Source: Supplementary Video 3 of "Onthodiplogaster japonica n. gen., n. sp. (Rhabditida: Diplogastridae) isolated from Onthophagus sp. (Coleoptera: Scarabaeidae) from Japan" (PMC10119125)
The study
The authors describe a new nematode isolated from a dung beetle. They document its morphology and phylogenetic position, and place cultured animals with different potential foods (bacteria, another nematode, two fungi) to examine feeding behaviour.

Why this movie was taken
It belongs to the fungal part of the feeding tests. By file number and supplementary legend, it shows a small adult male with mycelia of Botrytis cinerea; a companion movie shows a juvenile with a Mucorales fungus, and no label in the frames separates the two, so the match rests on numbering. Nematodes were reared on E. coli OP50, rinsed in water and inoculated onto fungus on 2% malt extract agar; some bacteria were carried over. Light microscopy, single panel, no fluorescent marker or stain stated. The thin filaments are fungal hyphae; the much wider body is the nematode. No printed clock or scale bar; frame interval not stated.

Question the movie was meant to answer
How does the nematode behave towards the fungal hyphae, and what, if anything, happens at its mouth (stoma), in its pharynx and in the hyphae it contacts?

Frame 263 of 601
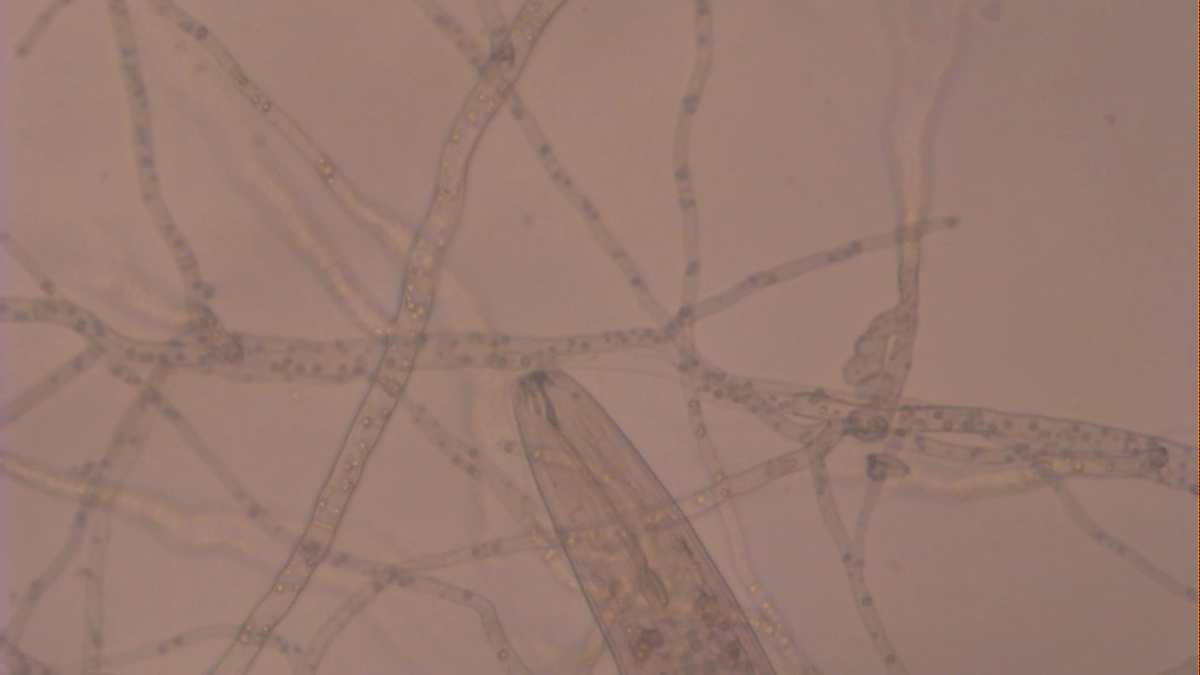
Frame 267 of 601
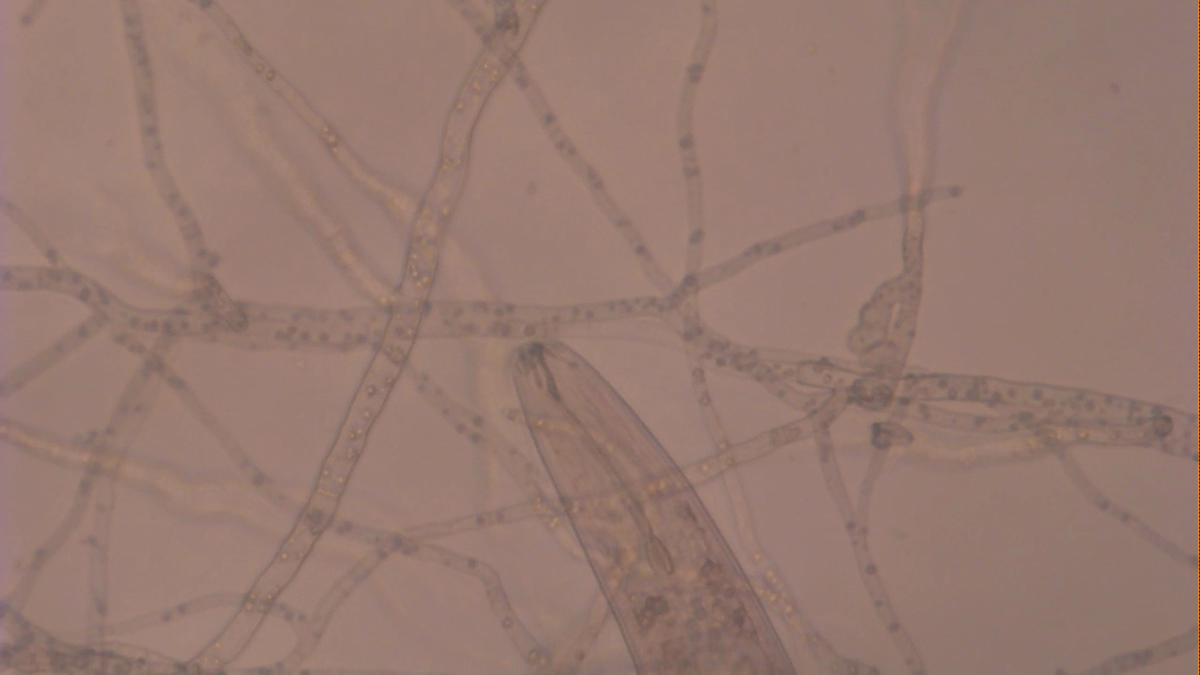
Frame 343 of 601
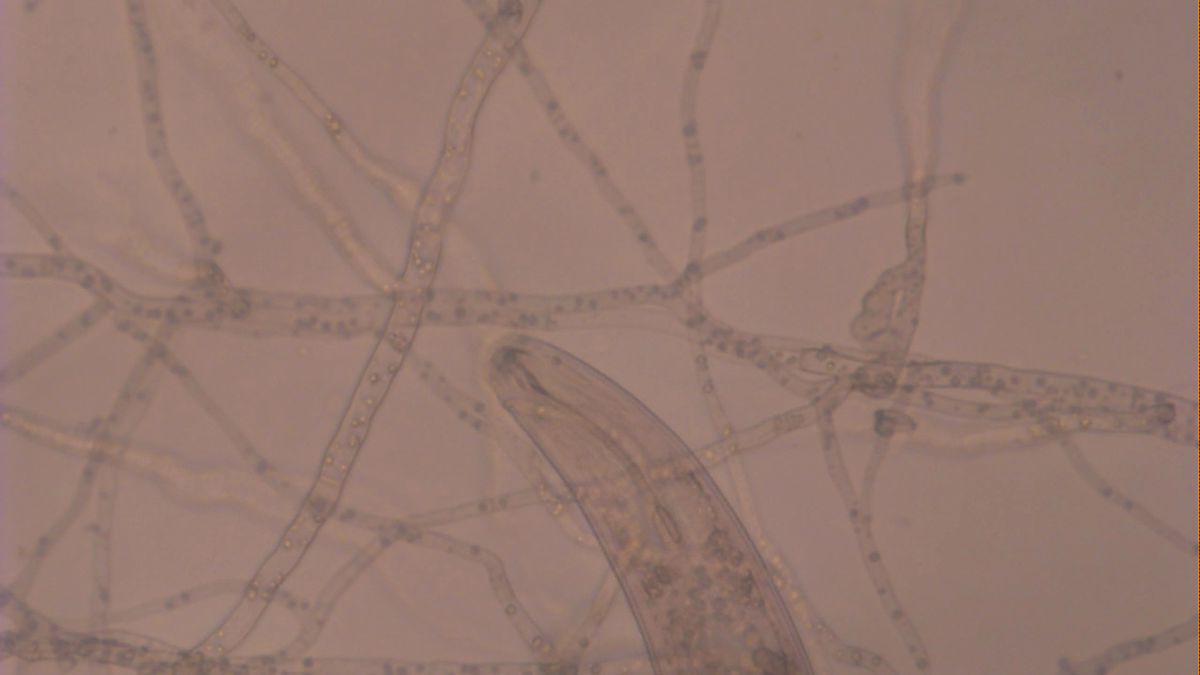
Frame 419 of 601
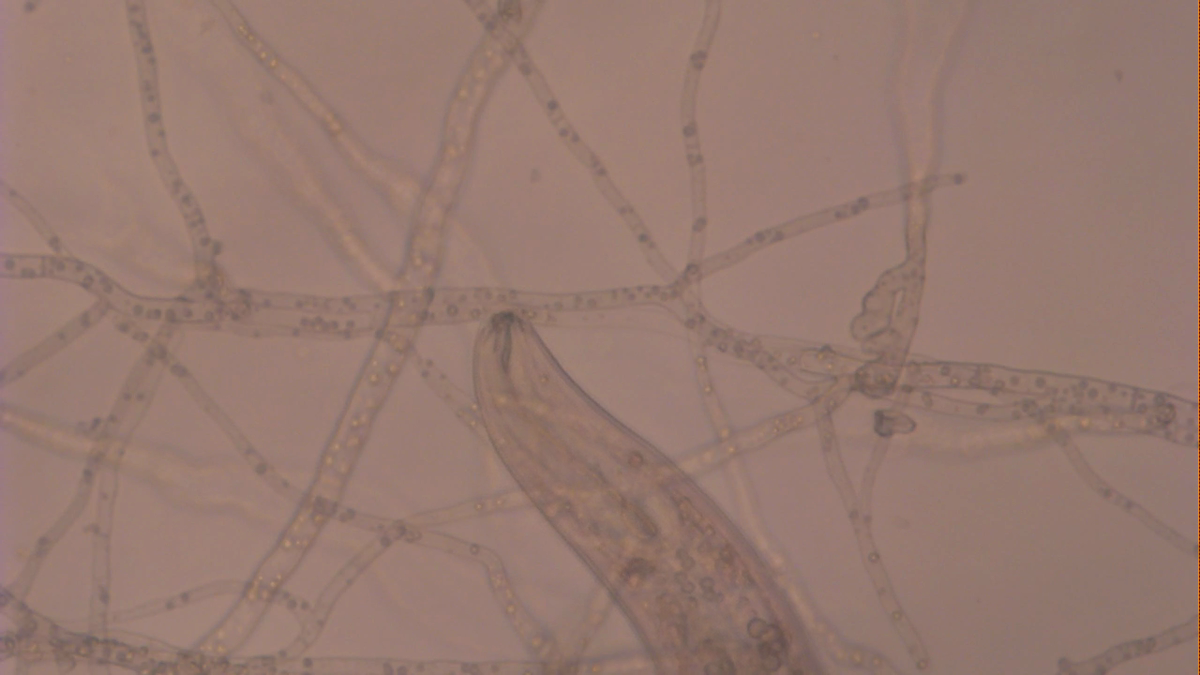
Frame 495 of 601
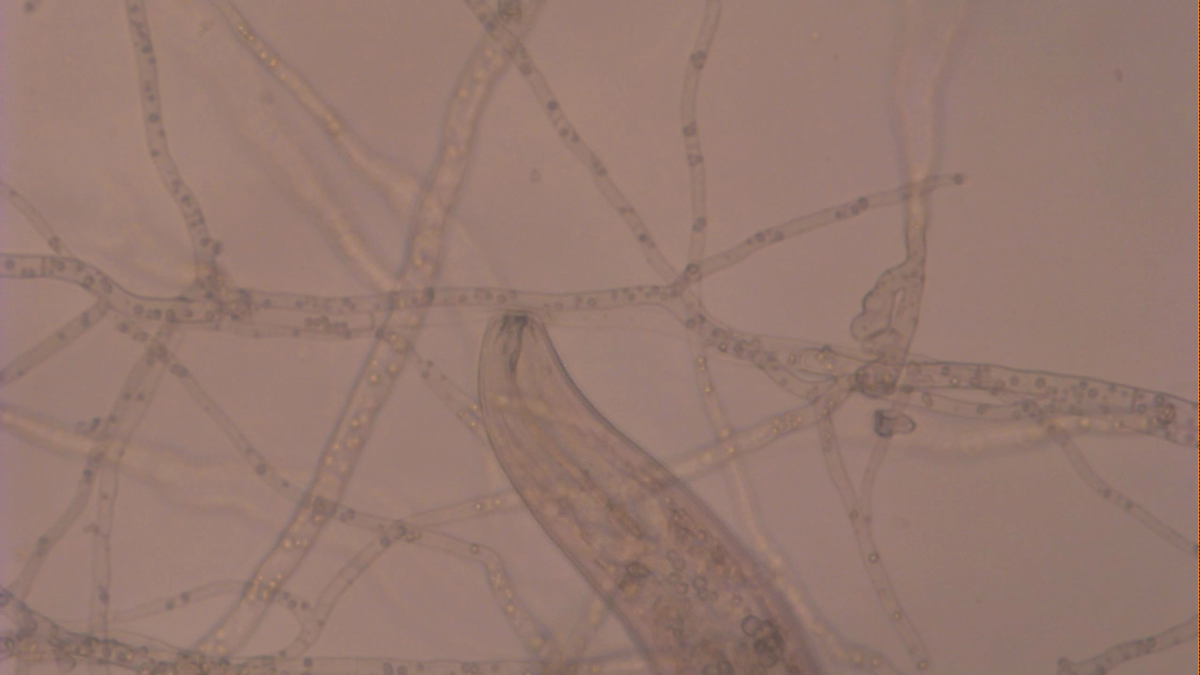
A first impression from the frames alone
A septum seems to pass cytoplasm first and shut later, then bows toward the drained side. Granules pass under the crossing hypha toward the male's mouth during frames 241-301, so the path was open. From about frame 451 a curved cross-wall is visible there with granules held behind it, and the drained stretch does not refill. Delayed plugging of a septal pore, with higher pressure behind it, would explain both the hold-back and the bow. Woronin-body plugging after wounding is known in other ascomycetes; seeing it happen under a feeding nematode would show how this defence limits the meal. The delay matters, because the pore apparently stayed open through a long outflow.

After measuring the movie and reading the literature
Fungal cross-wall blocks, leaks, then blocks a meal
While a tiny worm drank from one mould filament, granules beyond a cross-wall stayed put, then a few passed it in a brief burst, and none was seen to pass again before the film ended.

What could not be tested comes first. This is one wall in one hypha. No pore or plug is visible, pressure was not measured, and no other movie repeats the event. Mechanism is therefore inference.

The first reader saw a cross-wall that passed cytoplasm, shut at about frame 451, then bowed. The wall and the passage are there; the timing and the simple open-then-shut order are not.

Frames were registered to still hyphae, with the parallel upper hypha as control. Three crossings at the wall line are supported between 247 and 281. One is clean: a granule tracked from 368 to 397 and caught beside the wall. The other two rest on loss on the far side and gain on the near side, and the third has an ambiguous link. After 283 no passing body is found in 160 sampled frames. When the near side empties again at 419-443 the far side is still for the first steps. One front granule then leaves its place; it appears to merge back into the clump, and nothing new appears beyond the wall. So granule passage ended some 170 frames earlier than claimed.

The reader missed an earlier hold. In 15 of 15 frames checked from 61 to 241 the far side lay within 2 px of its start, while the near side lost most of its contents by 233-241. At 241-243 the far side surged and the near side refilled. A stage move hides 215-233.

The block was not fluid-tight. After 283 far-side granules crept 12 px or more and packed, and at 519-525 the clump jumped about 22 px toward the wall. Crossing granules also show no squeezing, so overlap of hyphae stays possible.

The wall's late appearance is mostly optical: a faint line is there by 100-197. The bow points to the emptied side but was already 1.7 px at 285-311 and did not grow. No earlier baseline could be fitted.

The paper reports only that contents move to the pharynx; Figs 2 and 5 show mouthparts, and the supplement has nothing on septa. Plugging with a bent septum is known after laser wounding, and open, slowly closing and reversibly closed walls are known in another fungus. What is left is a single case of hold, passage and hold while a nematode feeds, with cause untested.

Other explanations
(a) Granules themselves jam and free the pore: about 0.25. FOR: granules rest by the wall at x 365-367 and some then pass. AGAINST: after 281 the nearest stays about 10-15 px or more away, so the last hold needs something unseen. This is one form of the best explanation.
(b) Pore always open, flow follows suction only: about 0.2. FOR: pulses occur during feeding; creep and the 519-525 jump show motion continued. AGAINST: near side emptied twice with little far-side motion.
(c) Granules pass over or under the wall in an overlapping hypha: about 0.15. FOR: several filaments overlap, no squeezing seen. AGAINST: the clean track follows the lower hypha's own lumen.
(d) Registration, focus or stage artefact: about 0.05 for the flow (still control). The late appearance of the wall is mostly optical: about 0.9.
(e) Bow is a fixed shape: not excluded. It did not grow at the last emptying (1.71 to 1.1-1.7 px), one fit failed (0.18 at 391-419), and no earlier baseline could be fitted. The wall centre moved about 1 px toward the drained side, within possible focus effects.

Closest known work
Nearest, opened in passages: PMC5656841, laser wounding in Zymoseptoria tritici; rapid plugging, neighbour protected in 69 of 69 ruptures, sealed septum bends toward the wounded cell. Same: far side kept, bend direction. Differs: laser, labelled Woronin bodies, no passage after a first hold.
PMC5745230: review; plugging mostly from the intact side, some pores sealed in unwounded cells, reversible occlusion proposed.
PMC10023807: A. oryzae tip bursting, neighbour loss when plugging genes are deleted.
PMC2695808: Schizophyllum; a vacuole passes an open septum after laser dissection, slower closure of the apical septum, heat-induced closure reversible. So open or closed walls, organelle passage, delayed closure and reversibility are known. Left as new: hold, passage and hold at one wall during nematode feeding. 
PMC5519613 and PMC2694278: search results only.
Searches for nematode feeding with septal closure gave no equivalent, within open papers only.

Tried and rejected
Shutting at about 451: rejected (last supported crossing 277-281). Wall forming during the film: rejected, faint line from 100-197. Bow as a response to the last emptying: not supported. Early bow baseline: attempted, fit failed. Gap test: positive for 1 of 3 crossings, weak for one, negative for one. Far-side shrinkage (lower wall y 335.3 to about 333.5): dropped as evidence, no control wall measured and sd up to 3. Near-side wall position: shifts with focus at 391, not used. Near-side correlation at 241-243 and 419 onward: too low (0.26-0.39), not used for distances. Full seal: rejected, far side kept creeping. S4 as control: unusable.

